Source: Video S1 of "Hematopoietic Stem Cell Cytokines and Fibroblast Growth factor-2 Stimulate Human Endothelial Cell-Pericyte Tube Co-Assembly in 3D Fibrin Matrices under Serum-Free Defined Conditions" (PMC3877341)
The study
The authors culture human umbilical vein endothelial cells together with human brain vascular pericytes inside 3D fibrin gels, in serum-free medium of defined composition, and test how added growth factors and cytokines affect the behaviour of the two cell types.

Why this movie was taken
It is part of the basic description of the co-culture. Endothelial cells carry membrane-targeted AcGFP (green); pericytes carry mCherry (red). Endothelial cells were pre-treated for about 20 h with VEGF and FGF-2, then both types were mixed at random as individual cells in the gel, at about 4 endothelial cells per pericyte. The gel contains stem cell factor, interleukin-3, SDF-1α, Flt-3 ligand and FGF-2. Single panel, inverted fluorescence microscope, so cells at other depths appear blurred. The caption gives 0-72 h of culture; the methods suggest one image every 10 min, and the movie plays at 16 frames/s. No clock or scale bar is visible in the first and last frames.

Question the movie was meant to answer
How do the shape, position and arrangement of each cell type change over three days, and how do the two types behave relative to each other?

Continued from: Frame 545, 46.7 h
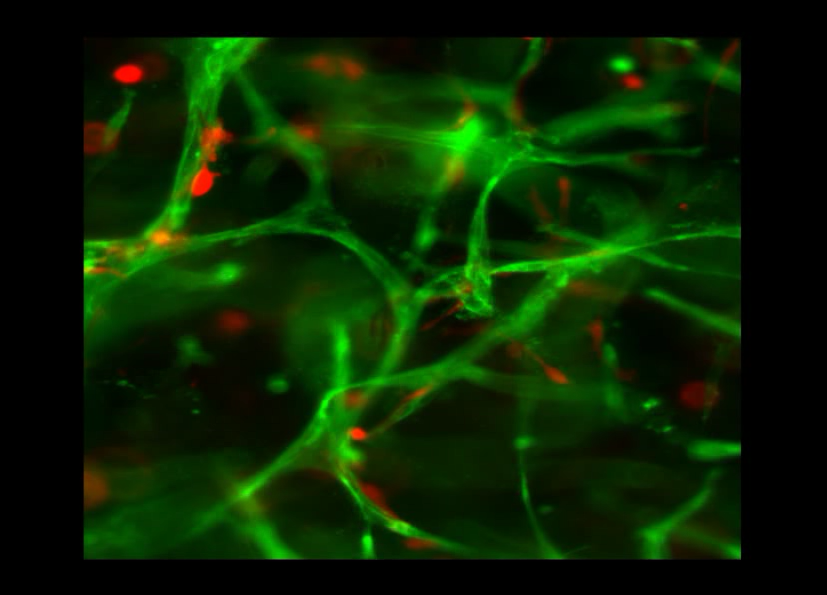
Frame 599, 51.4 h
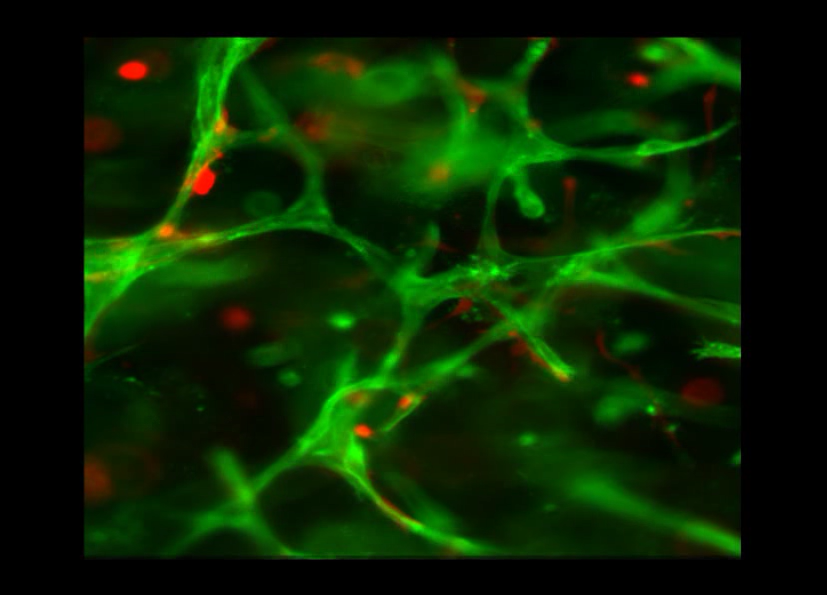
The endothelial cells renew the network by moving whole cells between branches. The curved branch's withdrawal from the diagonal cord was only temporary: its webbed foot extends down again by 47.5 h, crosses that cord and continues as an arm that lies along a stretched pericyte by 50–51 h. Above, the branch thins, as expected if cell material moves down the track. A forked endothelial process on the right-hand cord separates between 49.1 and 49.8 h, compacts, and by 51.4 h hangs from the upper cord as a blunt stub. This suggests a cell released its rear adhesions and followed its leading tips, although depth leaves the new junction unproven.

The branch left of the curved one stretches back to the column by 48.3 h, then parts again. By contrast, the lower-left junction broadens, and a strand at the right fuses into a continuous cord.

The pericyte in the lower-left loop draws in its long process while others stay beside cords, so endothelial cells may come to pericytes as well as recruit them. Lumens remain unproven.

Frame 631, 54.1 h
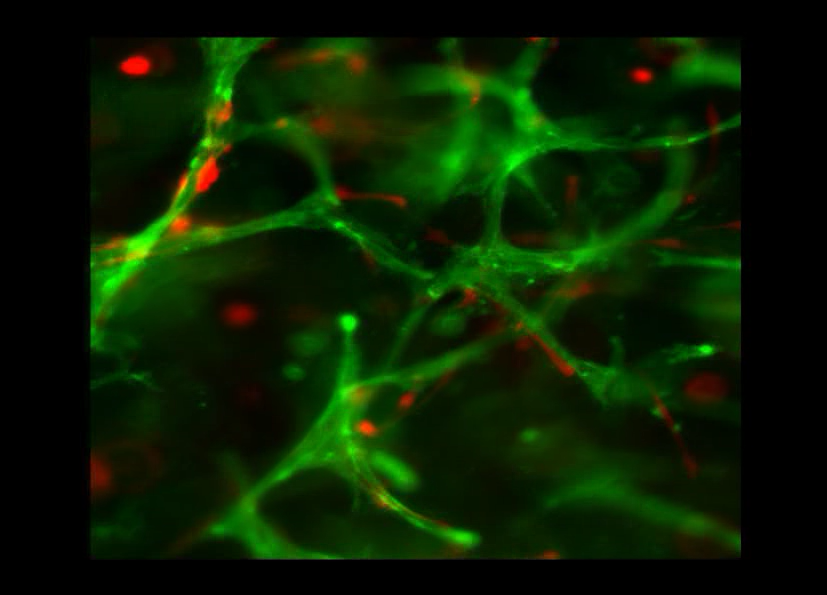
The endothelial cells are gathering scattered arms into a stronger central junction, and a pericyte makes its clearest move so far. The right-hand cord draws in its lower outer process by about 53.2 h and loses its continuous link with the outer strand, so that link was not durable; meanwhile its membrane broadens towards the foot of the curved branch and its upward arc becomes clearer. The arm beside the stretched pericyte advances past it, fans out by 53.2 h and apparently meets another endothelial cell. A lower-left process reaches a small rounded cell by 52.8 h, while the column's link to that junction thins. Tension could redistribute membrane from weaker anchors to stronger ones.

The branch left of the curved one meets the column again at about 51.9 h, lets go by 52.2 h and retracts by 53.3 h, its third short-lived contact there. The pericyte that had overlapped this branch leaves it as the contact fails and extends sideways, reaching the column's arch by 53.2–53.7 h. Directed recruitment is plausible, but depth leaves contact uncertain. Blunt endothelial fingers suggest tubes, but lumens remain unproven.

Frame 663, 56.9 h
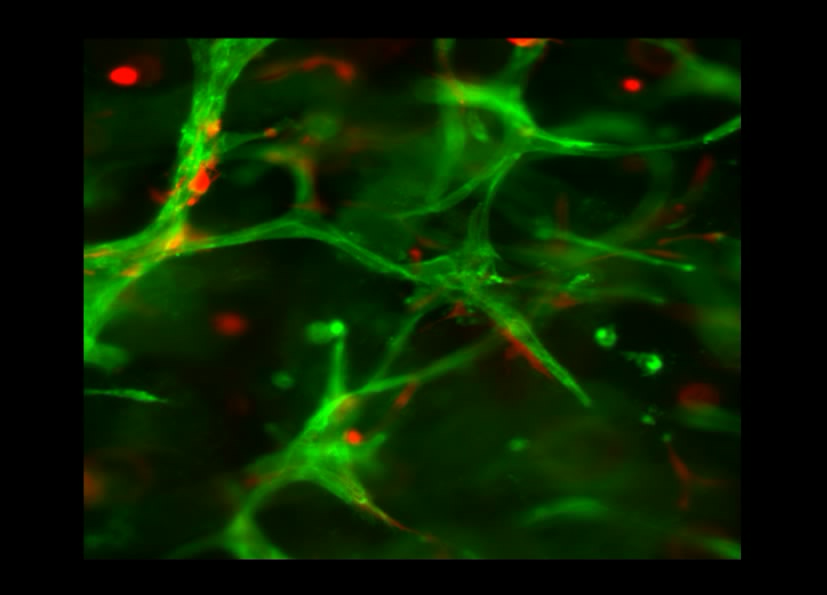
The endothelial cells are shortening poorly held outer arms while the left column broadens, and a pericyte now settles along its arch. This pericyte draws in its long trailing process by 55.1 h, gathers beside the arch, then spreads along it by 56.4–56.9 h. That sequence strengthens the case for recruitment, although PDGF-BB guidance and contact remain unproven. The column's several membrane edges spread apart and its junction with the bridge becomes a wider, smoother fork, perhaps through cells moving in or tube widening; lumens remain unproven.

Elsewhere, the arm beside the stretched pericyte loses its apparent endothelial partner by 55.1 h and tapers to a point, so that link was brief. The partner and its neighbour become compact bright rings by 56.2–56.9 h. These could be rounded cells or processes seen end-on as they run through depth, and their death is not shown. The right-hand cord parts near the curved branch's foot after 55.1 h. At the lower left, the endothelial arm steadily withdraws towards a broadening junction, leaving a thin mCherry process extended beyond its tip, so pericytes can outlast the endothelial arm they accompanied.

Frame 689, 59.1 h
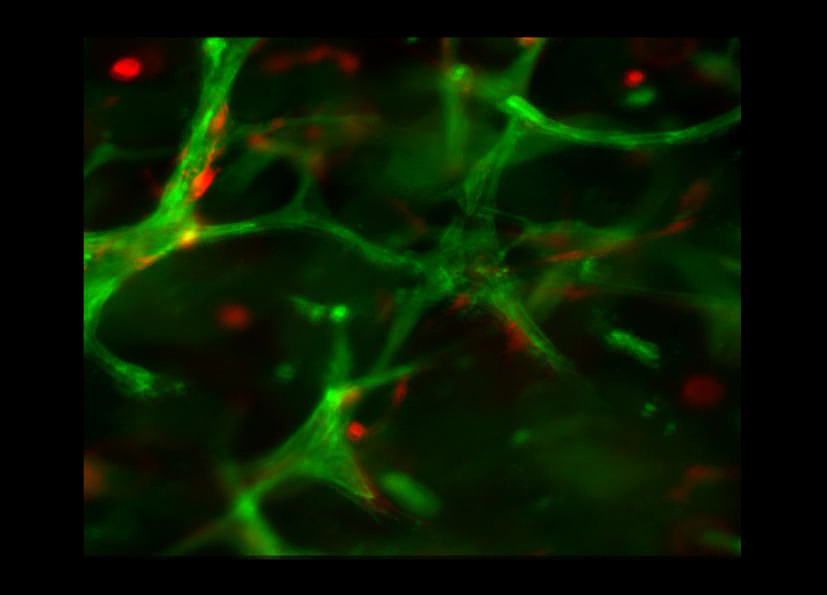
The endothelial cells are exchanging cells and links again, while the centre loses tension-bearing connections. The left column's lower leg extends from 57.7 h and apparently joins a spindle that has rounded into a ring; by 59.1 h they form one ragged-ended arm, so rounding may have preceded incorporation, though fragmentation remains possible. The lower-left junction releases its long diagonal link by 58.8 h as the steeper link broadens, and an endothelial finger leaves that junction, becoming a separate elongated body beside the pericyte process. The curved branch's foot flattens and frays, perhaps as anchors fail, while the upper cord gathers into a blunt knob with a smooth, continuous right arm.

The two bright rings at the right unite into one elongated membrane outline by 58.0 h, which favours living, mobile membrane over dying fragments.

As a right-hand endothelial process retracts, pericyte mCherry forms a longer strand there, again outlasting its neighbour. Pericytes stay along the column. Lumens remain unproven.

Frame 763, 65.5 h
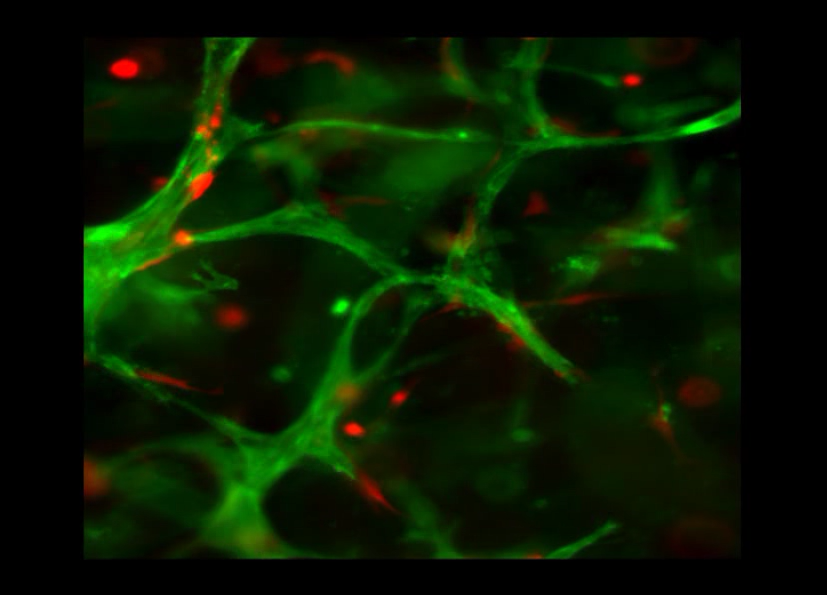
The endothelial cells now rebuild a connected centre, closing loops that had failed earlier. The lower-left junction's upright finger bends towards the bridge from about 61 h, meets it by 63–64 h and becomes a smooth, broad branch, while the older parallel link thins. The small bright sphere at its tip stays behind, so it was probably a separate body. The left column's lower leg first meets a deeper branch by about 60.5 h, reaches the lower-left junction by about 62.4 h, then thins, perhaps under tension; mCherry appears beside it from 63 h. A new strand from the column grows to the upper cord by about 63 h.

The upper cord's blunt knob parts from its junction by 62–63 h and travels outward along the right arm; a strand behind it restores the link by 64.4 h, suggesting cell migration along an existing track. The curved branch thins to a thread at 63.3 h, then recovers, with a pericyte at its foot.

The elongated body at the right becomes continuous with a process by about 59.6 h and is drawn back along it by 61.7 h, so it was a living endothelial tip. Pericyte mCherry on the column becomes beaded, through rounding or fragmentation. Lumens remain unproven.

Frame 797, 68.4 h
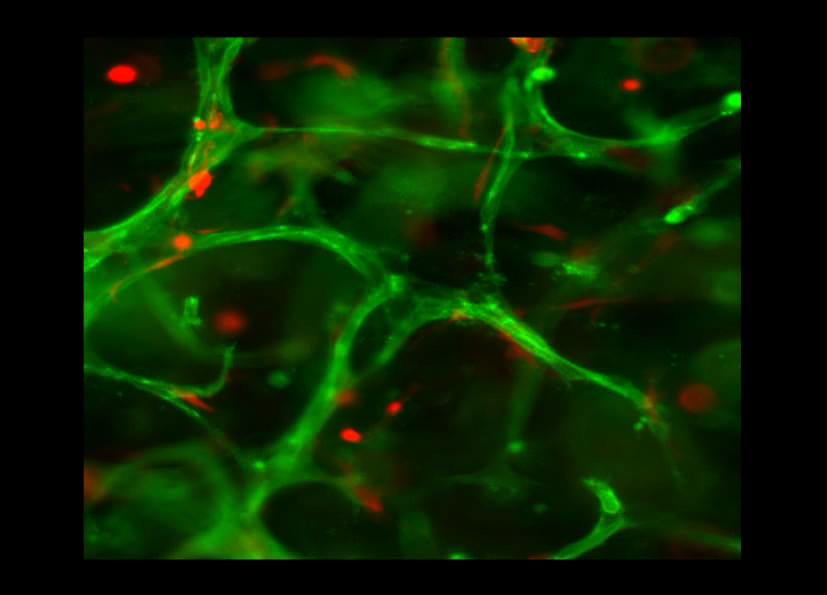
The endothelial cells recover a central link, then lose it, while the arm beside the stretched pericyte invades outward. The curved branch broadens towards its mottled foot until 66.4 h, then narrows upward from 66.9 h; by 68.4 h a beaded thread ends just short of the cord, leaving specks, so its recovery was temporary. Actomyosin contraction, with foot adhesions failing, would fit, the specks probably being torn membrane. A pericyte alongside becomes a streak and shifts upward with the branch.

At the right, an endothelial cell stretches towards the branch by 66.9–67.4 h, then rapidly withdraws. The arm beside the stretched pericyte, now the outer end of the bridge, instead advances from about 66 h until its tip reaches another pericyte at the lower right by 67.9 h, showing that endothelial cells can come to pericytes as well as recruit them.

The left column's lower leg sends up a hook by 67.9 h where a short mCherry process had lain, perhaps a shared track. The older parallel link thickens at its upper end. Sharper paired edges suggest tubes, but lumens remain unproven.

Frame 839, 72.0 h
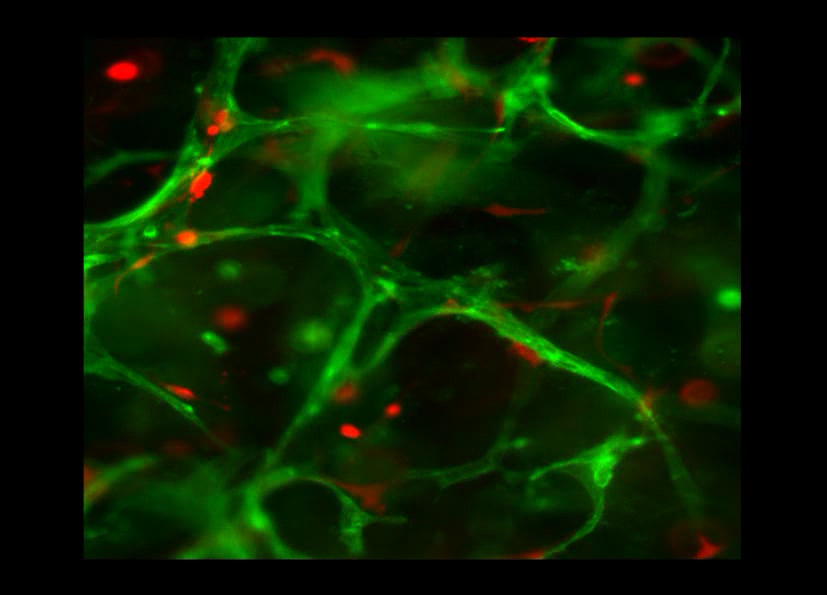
The endothelial cells abandon the failed central route and shift their links elsewhere. The curved branch's remnant retracts within about 40 min to a blunt stub and is drawn into the upper cord by 69.6 h, while specks stay at its old foot. This fast recoil fits actomyosin tension released when an anchor fails. A strand joins the left arch from above by 69 h and broadens, and a wide, defocused branch from the upper-right cord becomes clear by 70–71 h, curving towards the lower-right arm; a depth change could contribute. The lower-right cell fans out, then narrows into a process almost meeting that arm's tip. Not all links hold: the left column's lower leg detaches from the lower-left junction by about 70 h, the branch above that junction tapers to about half its width, and the upper cord's leftward strand frays.

At the lower left, an endothelial process grows along a pericyte and passes beyond it by about 70.5 h. At the right, a pericyte sends a long leading process towards the lower-right arm and its body follows, while several others remain compact.

After three days, single endothelial cells have built a branched but still-remodelling network, with only partial pericyte association. Lumens remain unproven.

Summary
Single endothelial cells build a branched network in fibrin by extending, joining, migrating and remodelling, while pericytes associate later and incompletely. At 0 h both types are mostly rounded and dispersed. Endothelial cells elongate and form short cords by about 9 h, then longer branches by 21 h, largely as whole cells join existing groups; about 75 separate endothelial objects fall to 30–45 by 25–40 h. Links are then repeatedly made, lost and rebuilt: the cross-field bridge parts by 28.5 h and returns by about 33 h, and one cell passes from the column to the upper cord at 30–33 h. The left column about doubles in width between 26 and 44 h and is wider still by 65 h. Between 54 and 72 h the central curved branch fails, while the left column, bridge and lower-right arm become the main route; the lower-left branch broadens, then thins at its foot after 69 h. Pericytes begin stretching at about 6–13 h. mCherry overlap with endothelial cells is near chance until about 19 h, then roughly 1.2–2 times chance. Integrin adhesion, proteolysis of fibrin and actomyosin tension probably drive assembly. In related cultures recruitment needs endothelial PDGF-BB, PDGF-DD, endothelin-1, HB-EGF and TGFβ1 (PMC9441561); none is measured here. Paired membrane edges suggest tubes, but lumens remain unproven.

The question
The movie answers this partly. Endothelial cells change clearly from separate rounded cells (0 h) to cords (21.5 h) and a broad, connected but unstable network (38.5, 54.1 and 72.0 h). Pericytes change less uniformly: the share that is clearly elongated rises from under one in ten to about half, and some lie along cords, as at the left column (54.1 and 72.0 h), whereas others stay compact and apart. Approach appears mutual: a pericyte settles along the column's arch at 55–57 h, and an endothelial arm reaches a pericyte by 67.9 h. mCherry-covered area also grows, mostly between 14 and 27 h; spreading, division and entry into focus are not separated. Depth blur leaves true contact, wrapping and lumens unresolved. Without controls, the movie cannot show which factors, or which cell type, are required.

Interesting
1. Lost links often re-form along similar paths, as with the bridge at 33 h and the curved branch at 42–43 h. Cleared fibrin tunnels may act as a matrix memory. The regrowth is clear; the tunnels are a guess. In related 3D matrices tunnels need MT1-MMP to form, but cells then move and remodel within them without it (PMC9441561). Adding an MT1-MMP inhibitor after the network exists, with labelled fibrin and confocal imaging, would test this: reuse predicts that regrowth continues.

2. Pericyte processes can outlast the endothelial arms beside them (56.9 and 59.1 h), and endothelial processes sometimes grow where mCherry already lies (19–21, 67.9 and 69–71 h). They may share tracks, or pericytes may mark sites for regrowth. Confidence is moderate, because depth is uncertain. Laser-cutting endothelial arms, with or without pericytes, and imaging regrowth in 3D would test it.

3. Some pericytes remain compact for much of the culture, including one at the upper left near the network. They may be poorly responsive, out of signalling range or nonviable. The heterogeneity is fairly certain, its cause unknown. Viability dyes, PDGFRβ staining and local PDGF-BB delivery could separate these explanations.

